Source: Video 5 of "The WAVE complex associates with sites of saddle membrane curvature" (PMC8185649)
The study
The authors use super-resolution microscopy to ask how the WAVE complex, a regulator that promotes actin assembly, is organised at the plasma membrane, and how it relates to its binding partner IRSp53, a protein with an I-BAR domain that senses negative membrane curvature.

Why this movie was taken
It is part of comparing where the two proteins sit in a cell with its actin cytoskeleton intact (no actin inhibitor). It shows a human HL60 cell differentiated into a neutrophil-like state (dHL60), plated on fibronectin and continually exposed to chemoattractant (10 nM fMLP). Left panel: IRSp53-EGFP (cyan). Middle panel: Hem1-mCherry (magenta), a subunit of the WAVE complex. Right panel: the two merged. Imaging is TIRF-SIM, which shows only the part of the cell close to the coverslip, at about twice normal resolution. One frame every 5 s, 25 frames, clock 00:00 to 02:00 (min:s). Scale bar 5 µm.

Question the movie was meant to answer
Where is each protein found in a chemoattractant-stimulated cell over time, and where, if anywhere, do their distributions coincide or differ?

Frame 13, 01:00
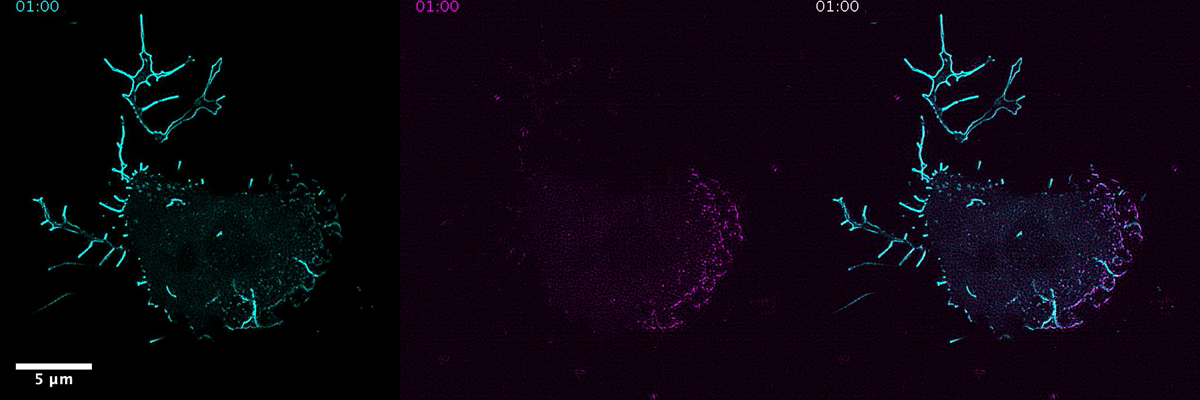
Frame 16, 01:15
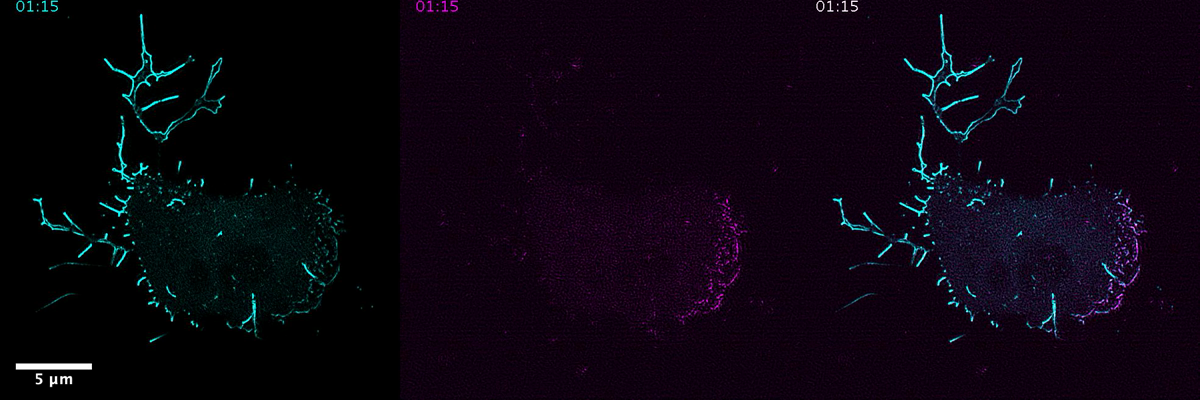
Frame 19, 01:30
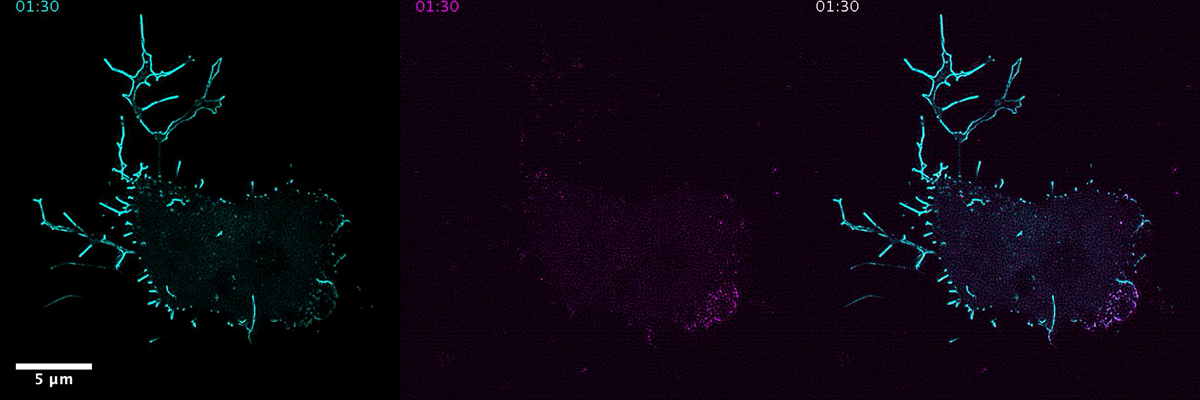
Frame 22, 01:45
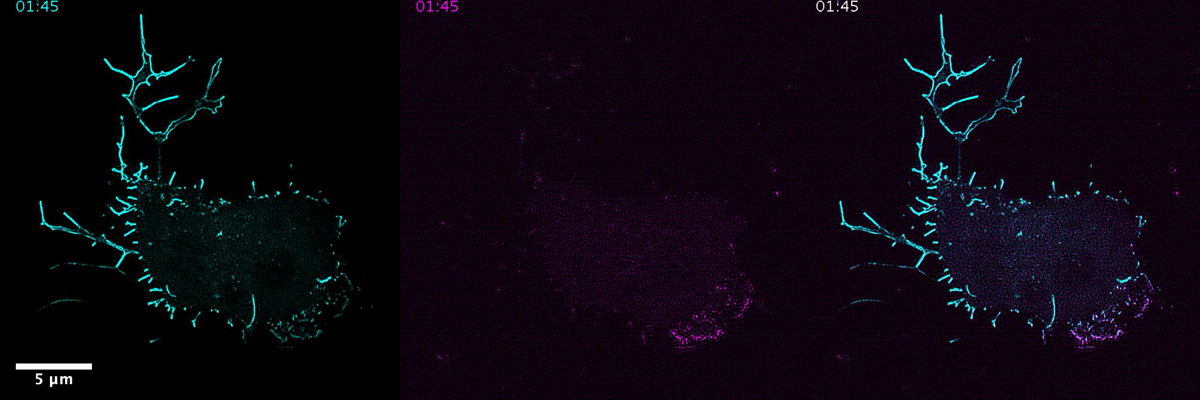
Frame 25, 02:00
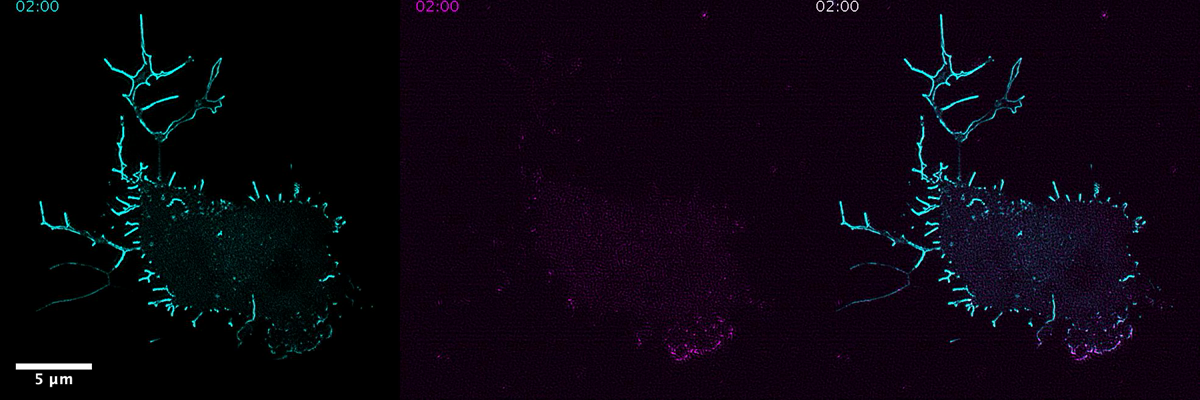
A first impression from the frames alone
Two long-lived IRSp53 rods bracket the only sector that keeps WAVE. Seen: both rods exist before the front collapses. One is overrun from about 00:15 and the other assembles from about 00:45. After 01:25 almost all strong edge Hem1 lies between them, and the rods persist for tens of seconds while Hem1 arcs turn over in 5-15 s. Inference: tethered IRSp53-lined tubes or folds could act as slow spatial memory, partitioning the edge and limiting lateral spread of WAVE activity or membrane flow. The notes treat the rods as dividers of lobes but not as the boundaries of the surviving front. One cell cannot exclude coincidence.

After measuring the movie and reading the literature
Shrinking cell front briefly ends at a rod
In one migrating immune cell the last WAVE-rich piece of the shrinking leading edge lies between two membrane rods, but it touches only one of the two, for 10-15 seconds, and earlier the WAVE signal lay on both sides of both, so the rods look more like markers of a collapsing edge than walls.

First, what could not be tested. A causal boundary needs front ends scored against randomised rods in many two-colour cells, or rods cut. The opened movies allow neither (0 of 4 show both proteins), so everything here is one event in one cell.

In this migrating neutrophil-like cell the WAVE-rich front shrinks from a broad crescent to a small lobe within two minutes. The first reader saw the last lobe between two persistent IRSp53 rods and proposed that the rods fence it in.

The containment is real. Between-rod Hem1 is 0.35-0.43 of the edge total in frames 11-17 and 0.67-0.97 in frames 18-25. Both rods last at least 85 s. Drift and late bleaching are too small to produce it.

'Bracket' overstates it. Only 1 of the 2 rods meets the front. The front's lower limit passes the lower rod without a halt, and from frame 15 inner-side Hem1 stays 1.5-2.3 µm from it in 11 of 11 frames. At the upper rod Hem1 lies on both sides through frame 17. In a single 5 s step the edge just above it goes dark while the lobe below brightens, and the surviving arc joins the rod's outer end for 10-15 s. Hem1 near the rod then dwindles, and by frame 25 the front is 2.6 µm away. The rod moves about 2.4 µm and turns, so it is a poor fixed memory. A third IRSp53 structure keeps Hem1 on neither side.

The chance test cuts both ways: 23-29% of random rod pairs contain as much of the final front, but 0.3-0.4% as tightly, for a pair chosen after the event. Against my reading, loss at frame 18 is deepest right beside the upper rod.

In V6 (IRSp53 alone, 1 cell) an advancing edge covers 5 of 7 fibres and leaves 2 of 7. Fronts can pass fibres in that cell; whether WAVE does is not shown.

I favour an ordinary account (inference, about 75%): a front that shrinks and turns, with rods as overrun fibres or clefts between lobes. A local boundary at the upper rod alone is about 17%; two-rod memory about 3%.

The source paper shows this experiment in Fig. 6 B and does not describe rods as boundaries; figures S3, S4 and 7 do not either. IRSp53-null cells keep WAVE patterning, so any boundary would come from membrane shape more than IRSp53. The nearest opened paper proposes curvature pinning of PIP3 waves in Dictyostelium. What is left as new is a brief, single coincidence of a WAVE front end with a rod.

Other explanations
(a) U alone (1 of 3 rods examined) acts as a short-lived local boundary for WAVE spread or collapse. For: sharp one-sided Hem1 in frames 18-22, loss deepest beside U; one front end at a fibre in V6, by eye. Against: Hem1 on both sides of U for over 40 s before; front leaves U; Hem1 above U again in frames 20-21; 5 of 7 V6 fibres are covered by the advancing edge; one event. About 17%.
(b) Both rods act as slow spatial memory, as proposed. For: they outlive the Hem1 arcs and bracket the final front. Against: L is passed without a stop and is 1.5 µm or more from inner-side Hem1 in 11 of 11 frames; U moves about 2.4 µm; the third rod preserves no sector. About 3%.
(c) Artefact: upper edge leaving the TIRF field, bleaching, or reconstruction. For: TIRF cannot separate lift-off from loss of Hem1. Against: IRSp53 puncta remain at the upper edge after frame 19; drift and late bleaching are small. About 5%.

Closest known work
Nearest idea: PMC8479871 (opened, passages): in actin-inhibited Dictyostelium, high curvature at the contact perimeter pins and guides PIP3 waves and is proposed as a diffusion boundary. Same idea; different signal, structure and cell.
PMC8185649 (opened, source): WAVE excluded from IRSp53 tubules, present at lamellipodium; no front boundary at rods.
PMC4167701 (opened, passages): advancing lamellipodia overrun filopodia shaft adhesions in fibroblasts and may pause at their distal end; no WAVE or IRSp53, no lateral bracketing.
PMC10332813 (opened, passages; review): Hem-1 waves in neutrophils as an excitable system organising protrusion; it cites Weiner et al. 2007, not opened.
PMC6385187 (opened, passages): full-length IRSp53 makes dynamic filopodia, I-BAR alone stable ones; no WAVE front.
PMC5762918 (abstract only): curvature feedback constrains lateral diffusion in cortical waves in immune cells.
Left as new: one event in one cell where a WAVE front ended at an IRSp53 rod for 10-15 s.

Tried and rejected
Rod tracking at one IRSp53 threshold missed U in frames 7-8 and 11 because it merged with or broke from neighbouring signal; checked by eye. A first front-to-rod distance script failed on an empty mask and was redone. Random placing of a fixed-width bracket gave 1-22% in frames 18-25; not independent between frames and picked post hoc, so not used as a p-value. Wide-window asymmetry at L was uninformative because it catches the distant front. V1, V7, V9 viewed for repeats: V1 and V9 have no IRSp53 label, V7 no Hem1 label. My first draft gave 15-20 s contact at U and called the upper collapse a single unit; checks narrowed both.

